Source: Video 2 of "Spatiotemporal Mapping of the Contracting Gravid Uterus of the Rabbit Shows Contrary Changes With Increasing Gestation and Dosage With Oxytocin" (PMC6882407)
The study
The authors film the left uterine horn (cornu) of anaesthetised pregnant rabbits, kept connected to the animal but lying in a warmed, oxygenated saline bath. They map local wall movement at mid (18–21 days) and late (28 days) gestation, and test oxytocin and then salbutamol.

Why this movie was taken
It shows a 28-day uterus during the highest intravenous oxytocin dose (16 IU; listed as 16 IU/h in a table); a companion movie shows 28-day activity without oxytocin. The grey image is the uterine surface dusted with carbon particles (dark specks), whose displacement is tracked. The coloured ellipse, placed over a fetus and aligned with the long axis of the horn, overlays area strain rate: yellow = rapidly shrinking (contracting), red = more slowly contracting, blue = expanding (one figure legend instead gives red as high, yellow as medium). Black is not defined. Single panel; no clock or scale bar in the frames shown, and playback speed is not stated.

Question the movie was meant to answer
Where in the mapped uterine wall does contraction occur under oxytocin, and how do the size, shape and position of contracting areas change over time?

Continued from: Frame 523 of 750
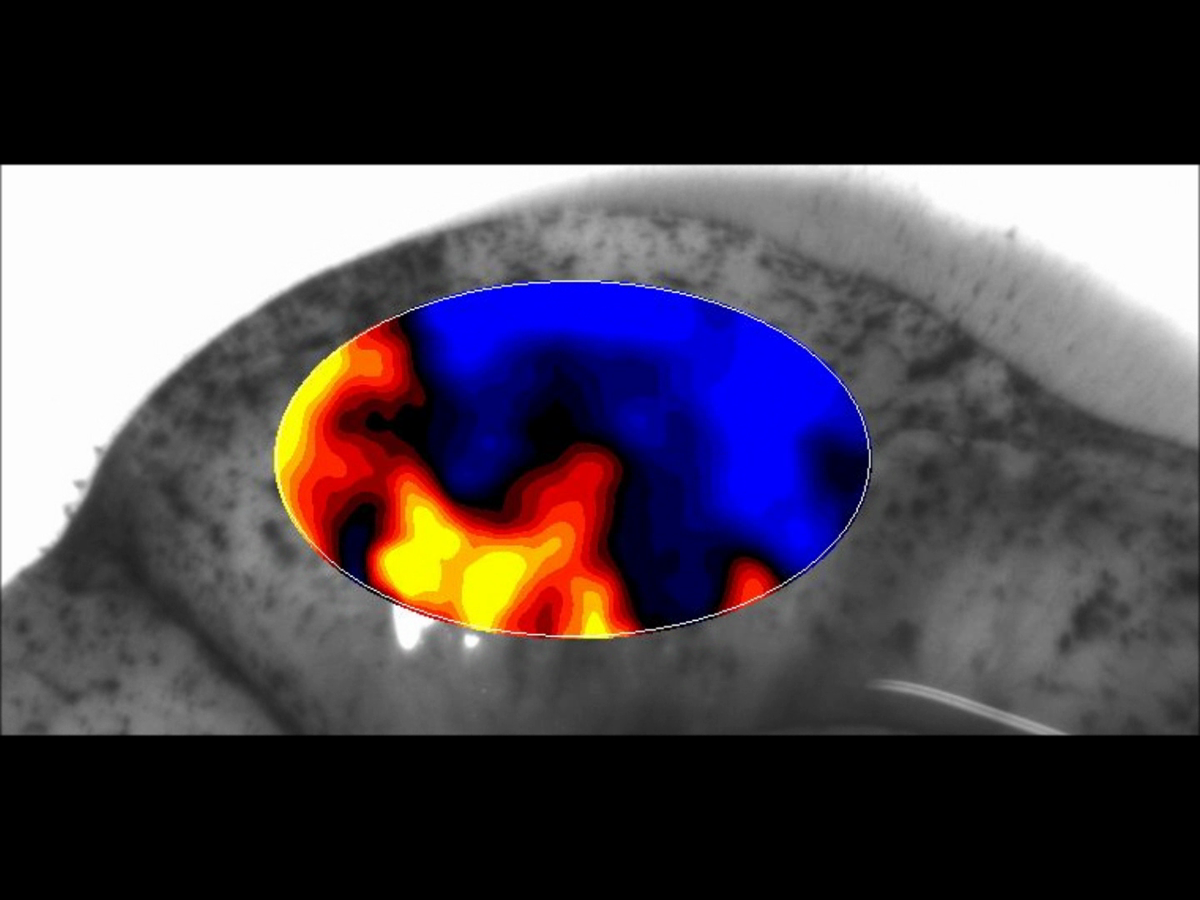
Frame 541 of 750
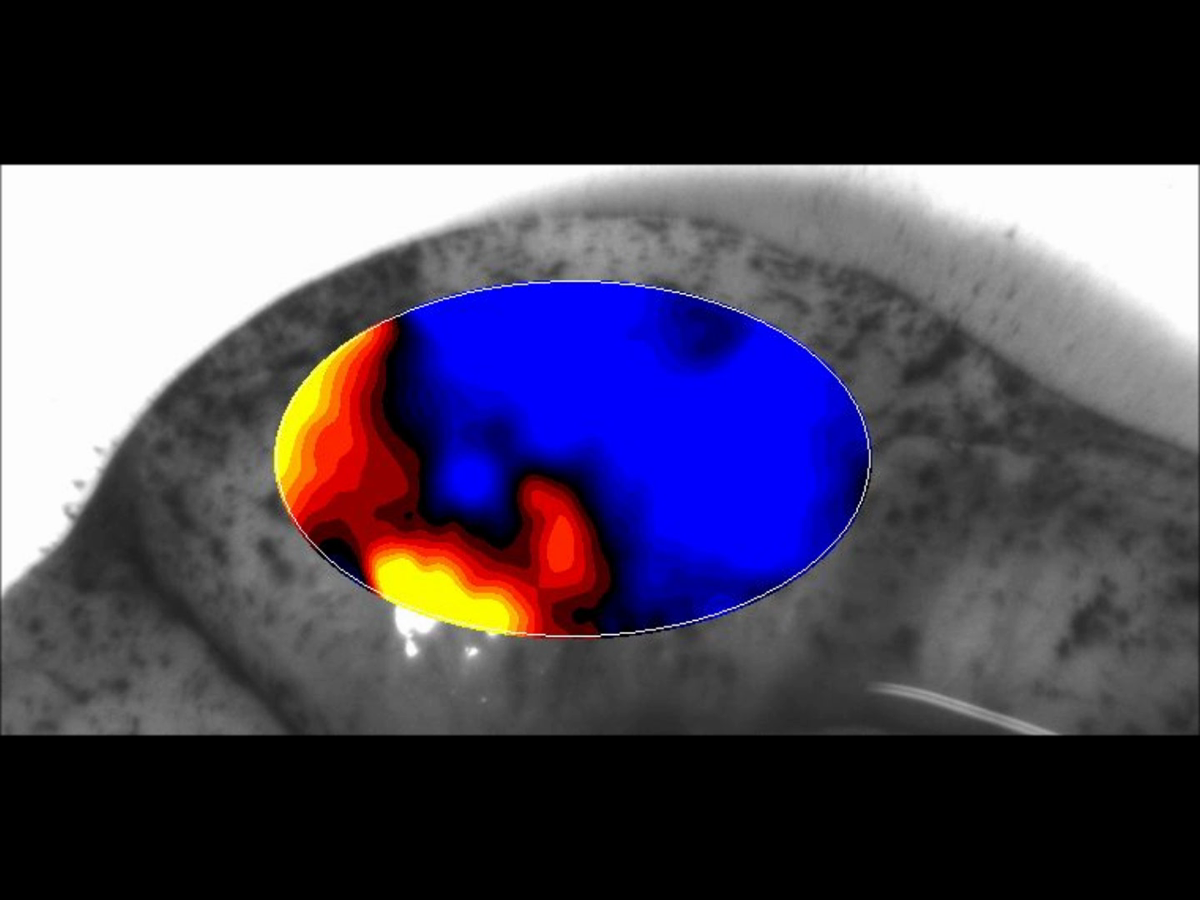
The myometrium is relaxing at full rate over most of the mapped wall, while its late-recruited muscle makes a last, reorganised effort at the rounded end. Expansion filled in the weaker central areas, and the isolated remnant near the narrowing shrank and vanished without recruiting neighbours, so it was a dying focus, not a new start. The mid-wall column lost its fast shortening, narrowed to a finger and is weakening at its base on the opposite margin.

The still notch did not divide the rounded end, as I expected: shortening closed it, and the tip, after slowing briefly, strengthened and widened. The separate opposite-margin centres also condensed into one fast patch, though glare beside it makes its exact rate less certain. Renewed firing in still-excitable cells, perhaps stretch-triggered, could explain the tip. Because expansion and tip shortening now rise together, displacement of contents into the slack wall again looks plausible, alongside calcium clearance.

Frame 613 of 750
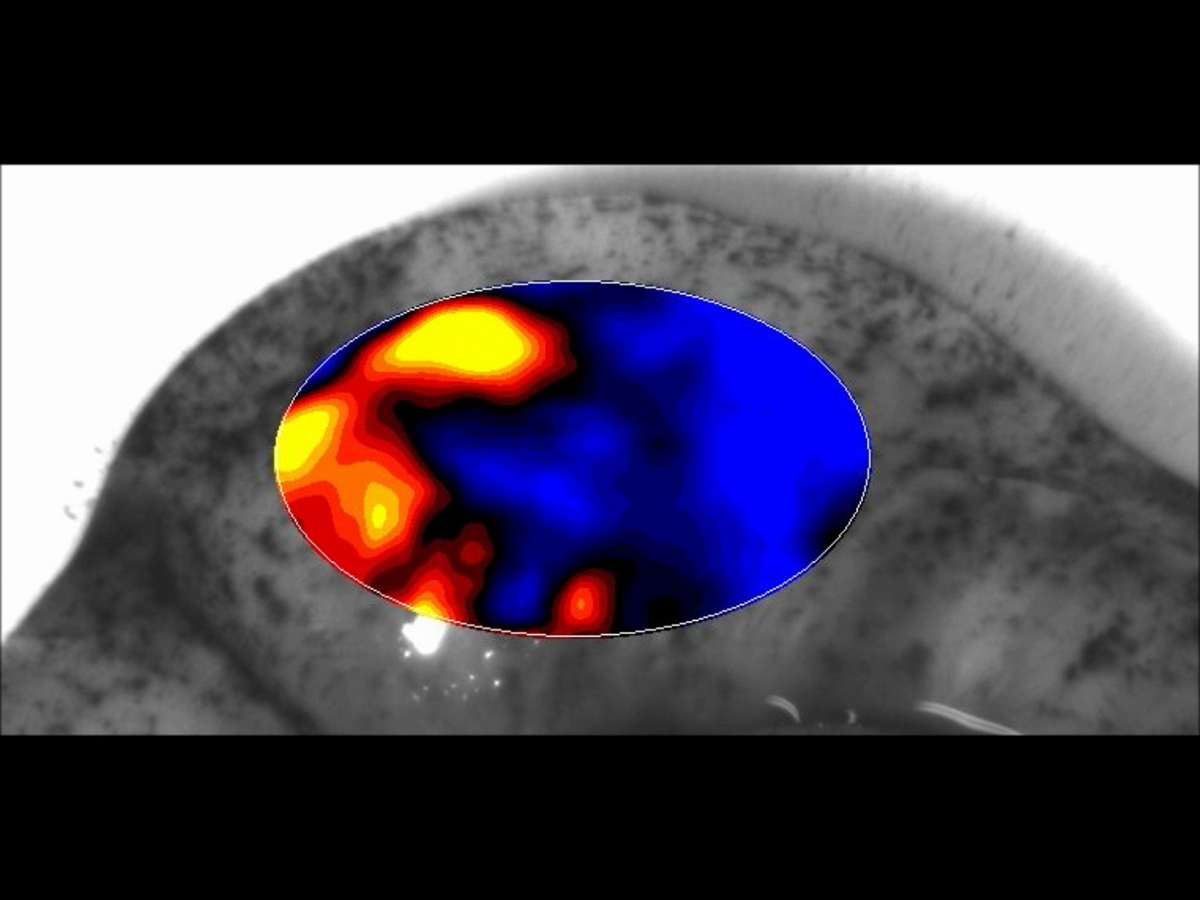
The myometrium is starting a new round of shortening at the rounded end before the last one has fully ended, so the tip's activity was not the "last effort" I described. The tip first withdrew from the leading margin, then strengthened toward the opposite margin. Meanwhile a small separate focus appeared on the leading margin nearer the narrowing, shifted toward mid-horn and faded without spreading. Next, an arm with its own peak appeared along the leading margin near the rounded end and grew rapidly into a fast patch, while the tip slowed. That marginal muscle had been lengthening strongly, so its cells have probably recovered excitability. Coupled spread from the tip could have triggered them, although a local pacemaker or stretch could too.

Older activity on the opposite margin faded: the mid-wall finger retracted and the fast patch broke into small foci. Central lengthening slowed first in a transverse zone beneath the failed focus, while the horn's outline rose and its length along the axis began to recover, consistent with refilling. The narrowing end still expands strongly. This time it has not led, weakening my suggestion of a fixed starting order, but the leading margin near the rounded end again looks like a favoured site.

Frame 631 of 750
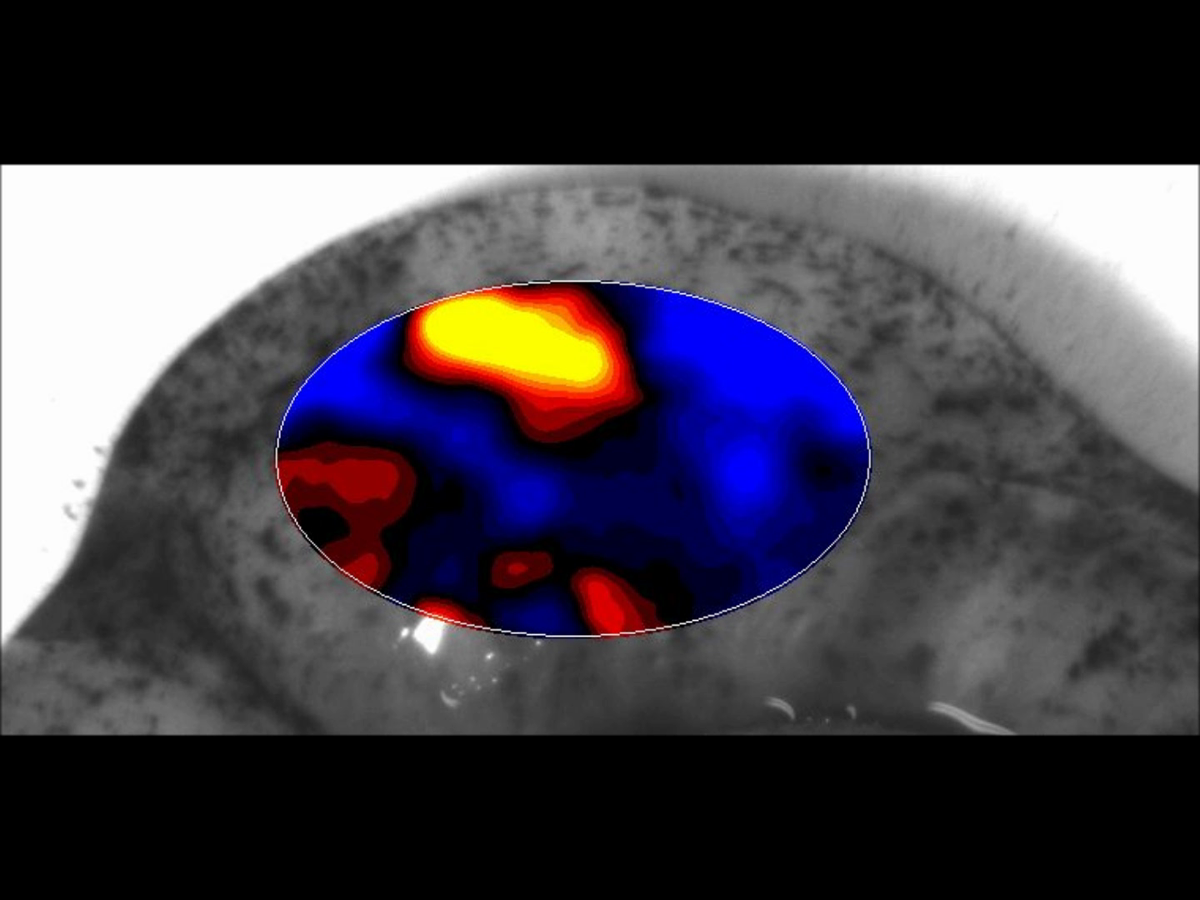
The myometrium's new contraction has separated from the fading tip and is moving along the leading margin toward the narrowing. The bridge between them broke as the tip dropped from fast to slow, patchy shortening, yet the marginal patch stayed at the top of the scale. It therefore no longer needs the tip's activity, even if the tip triggered it. Its front advanced and sent a slower lobe toward mid-wall, while muscle behind it switched to strong lengthening. With both edges moving the same way, this is clearer travel than the in-place fading seen earlier, probably coupled excitation along longitudinal bundles with repolarisation following.

Lengthening has eased through much of mid-wall and toward the opposite margin near the narrowing, but strengthened along the leading margin ahead of the patch, where active muscle or displaced contents may be stretching the wall. The opposite-margin focus nearer mid-horn flared briefly, then weakened without recruiting the wall. My previous note tied this new round too closely to the tip: the tip was ending its activity, and the margin now carries the contraction.

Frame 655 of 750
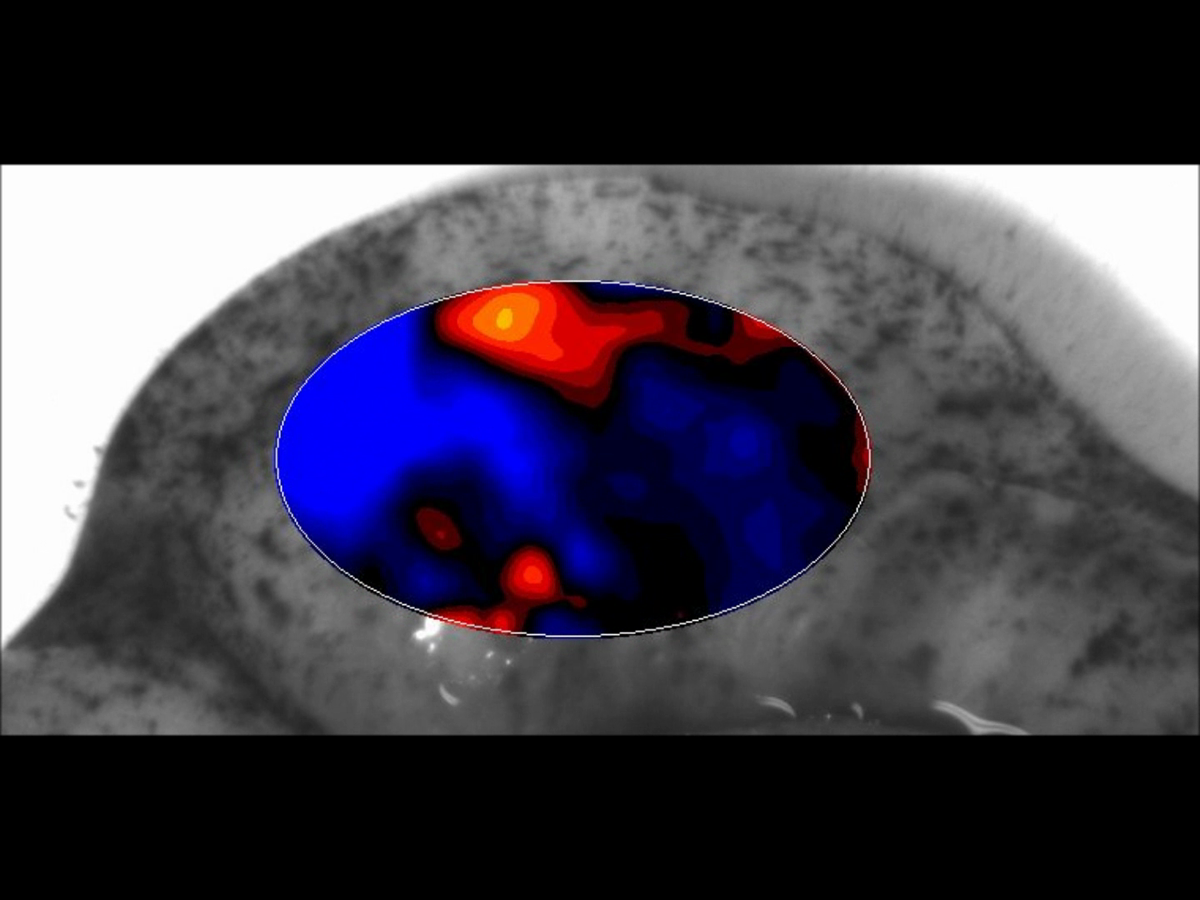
The myometrium's new contraction is weakening at its core while slower shortening extends along the leading margin almost to the narrowing. The marginal patch held the top rate, then its peak shrank and dimmed nearly in place as its trailing edge crept forward. Travel was therefore less complete than I suggested: the front moves, but the strongest muscle mainly fades. Its mid-wall lobe detached and died out.

Ahead of the patch, strongly lengthening wall first eased to near stillness, then rapidly joined a thin arm of slow shortening. Less stretch from the weakening patch could explain the easing, but the switch to shortening suggests coupled recruitment. A weak focus at the narrowing edge arose before the arm arrived, so local firing or excitation from beyond the map may help.

The tip's residual activity ended and the rounded end now lengthens at full rate, probably relaxing as calcium clears. Opposite-margin foci flare and regroup without spreading; those beside the glare are less reliable.

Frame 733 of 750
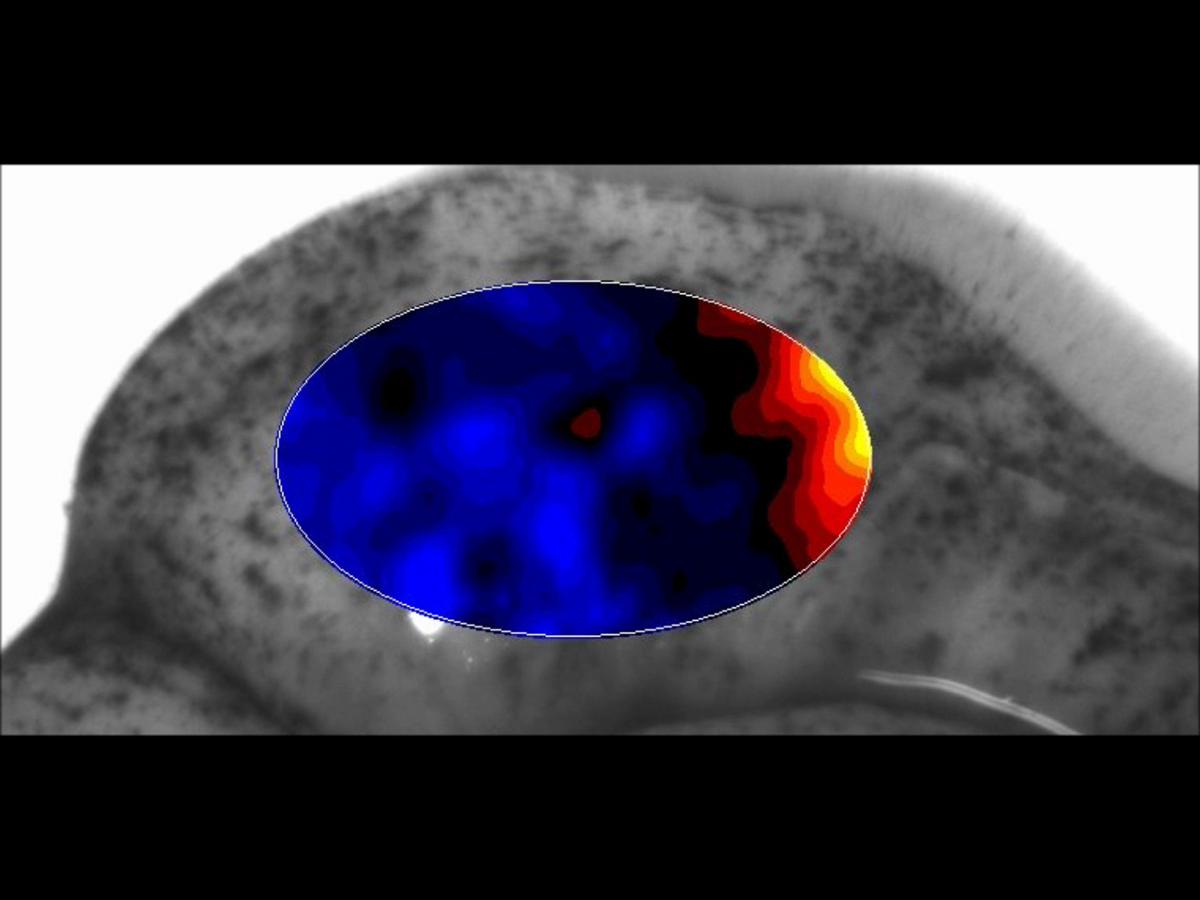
The myometrium has carried its third contraction along the leading margin into the narrowing end, where it is now weakening and perhaps passing beyond the map. The weak shortening near the narrowing abruptly intensified as the old core dimmed, spread both ways along the margin, then wrapped around the end. My last note undersold the travel: the fastest contraction did move, but by relay to a fresh centre, probably through coupled recruitment of locally excitable muscle, though excitation entering from outside could contribute.

A slower fringe reached mid-wall and briefly merged with foci there, then retreated, so this contraction never became a sheet. Strong lengthening followed behind it along the margin, then eased over most of the wall as shortening declined. The rounded end bulged outward, so calcium clearance there, displaced contents and refilling probably all contributed. Opposite-margin foci faded, and one tiny mid-wall focus persists without spreading. Across three cycles, oxytocin sustains repeated contractions whose route and extent vary.

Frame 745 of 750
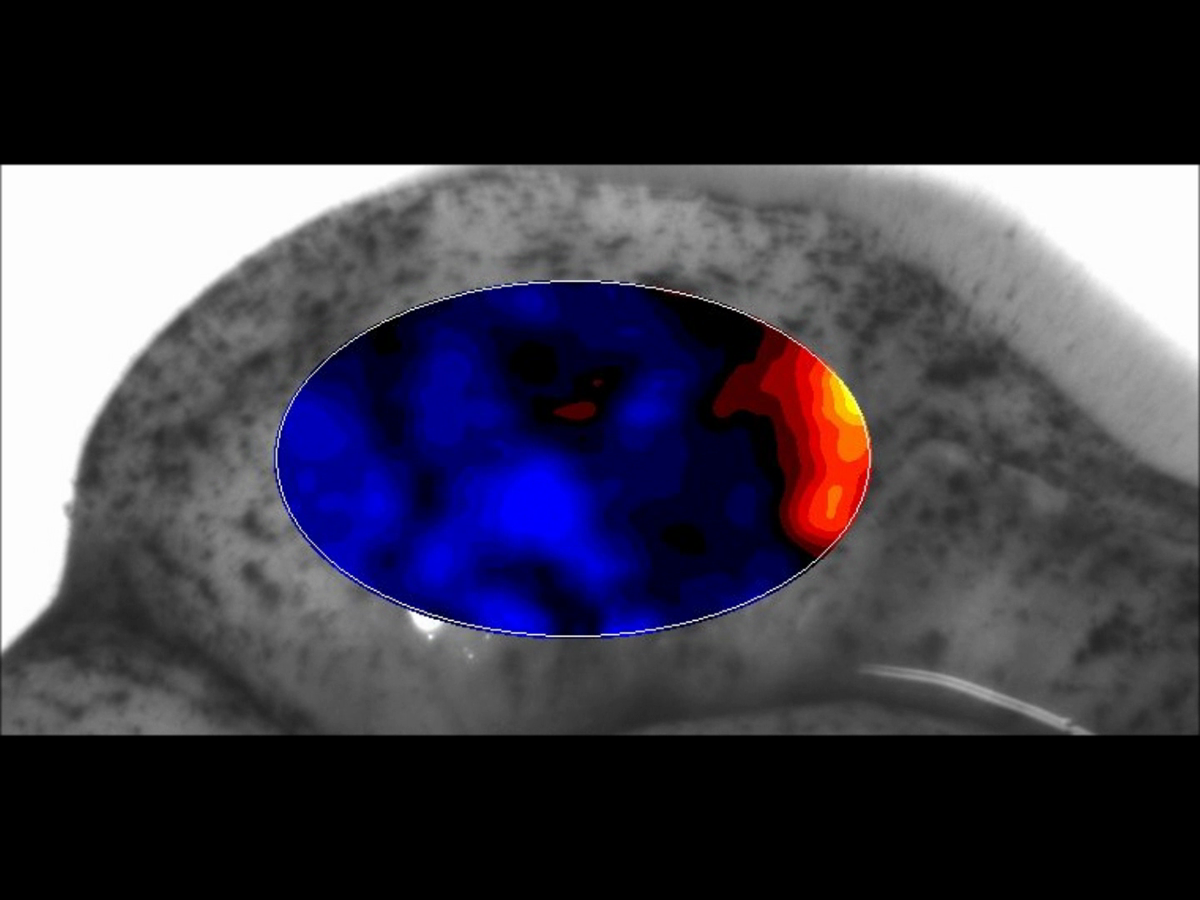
The myometrium is keeping its third contraction going at the narrowing end, but as a band across the horn that is fading unevenly. The whole band first weakened and lost its fastest rate, on both its leading and opposite sides. It then partly revived, with a small fast centre returning on the leading side and a slower one standing out toward the opposite margin. The slow arm along the leading margin meanwhile fell almost still or began to lengthen weakly. My last note's "weakening" was therefore right overall but too smooth: some cells are probably firing again, or firing later than their coupled neighbours, as others repolarise. Whether the contraction continues beyond the map cannot be seen.

The mid-wall focus flattened, and a tiny separate speck of slow shortening appeared beside it, but neither recruited its surroundings. Nearby, lengthening gathered into one stronger central patch while easing in places, which fits uneven late relaxation and refilling. Under this oxytocin dose, quiet muscle, local foci and a regional contraction still coexist in the wall.

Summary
Myometrial cells shorten when excitation raises calcium; gap junctions pass excitation on and oxytocin generally increases it. This wall ran through three contraction episodes of different extent. Real time is unknown, so times are frame numbers.

In the first, shortening near the narrowing (frame 1) gave way to a patch near the rounded end (73). Patches merged into a sheet that briefly covered practically all the mapped wall (about 127–145), broke up from its middle (by 169–187) and relaxed almost everywhere (241). The second began at the narrowing edge and one long margin (337), built at separate centres (421), peaked with about nine-tenths of the wall contracting (481), then relaxed from the narrowing end and that margin (511–541). The third arose on that margin near the rounded end (613), moved by relay to the narrowing end (733) and stayed regional, weakening and partly reviving (745).

Specks beyond the two ends of the map came closer by roughly 13% by 187 and returned to their starting distance by about 301. They drew in again, by roughly 8% from a longer start, during the second episode, and had nearly regained that length by 745. The outline at the rounded end was still drawn in at 241, well after the mapped wall began lengthening. Shortening was thus largely reversible, but refilling lagged. Falling calcium, passive stretch and displaced contents probably all contribute to lengthening.

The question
The movie answers partly. Contraction occurred in every part of the mapped wall, but everywhere at once only briefly, in the first episode. It began as patches or bands, mainly at the narrowing end and along one long margin (1, 73, 337, 421, 613). Patches grew, merged with foci ahead of them and sometimes filled or nearly filled the map (121–145, 481), then fragmented or shrank (187, 541). Position changed by fading in one place and growing in another, and once by clearer travel along the margin (613–733).

The companion recording without oxytocin also shows shifting patches and one contraction moving from the rounded end toward the narrowing. Its contracting area never exceeded about 78%, or 37% at top rate, against 100% and 93% here, yet the horn still shortened by about 12% from its longest. This fits oxytocin widening synchrony more than depth of shortening, but it is one pair of recordings and the two strain scales could not be shown to match. The ellipse hides activity beyond it and stays fixed while the wall slides under it by up to about a tenth of its length, so small position shifts may be displacement. The scale saturates, glare distorts the opposite margin, and area strain does not separate muscle layers.

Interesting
1. Favoured sites with flexible order. The narrowing end and the margin near the rounded end repeatedly hosted early activity, but the lead changed. In rats, excitation tends to start at placental sites on the mesometrial border or near the ovarian end [PMC6046083]; across species, multiple initiation sites are recorded, and mobile ones are proposed in women [PMC13134432]. Several excitable sites may compete here, or excitation may enter from outside. Moderate confidence, given three episodes. Test with longer recordings, electrode arrays extending beyond the map, and the placental site located.

2. Relaxation starting inside contracting muscle. The centre lengthened while both ends shortened (187), and expansion continued after the ends largely stopped (241), when less than half of the lost horn length had returned. Local repolarisation could begin this, with stretch adding to it. I am confident of the pattern but not its cause. Test with combined calcium or voltage imaging and strain mapping, plus intrauterine pressure.

3. Foci that fail to spread. Small mid-wall foci sometimes joined a contraction (421–439) but elsewhere stayed isolated (301, 745), and a marginal focus faded alone (about 559–601). Neighbours may be refractory or poorly coupled, although fetal movement or tracking error could mimic this. Low to moderate confidence. Test by pacing at different cycle phases, with gap-junction block and ultrasound of the fetus.

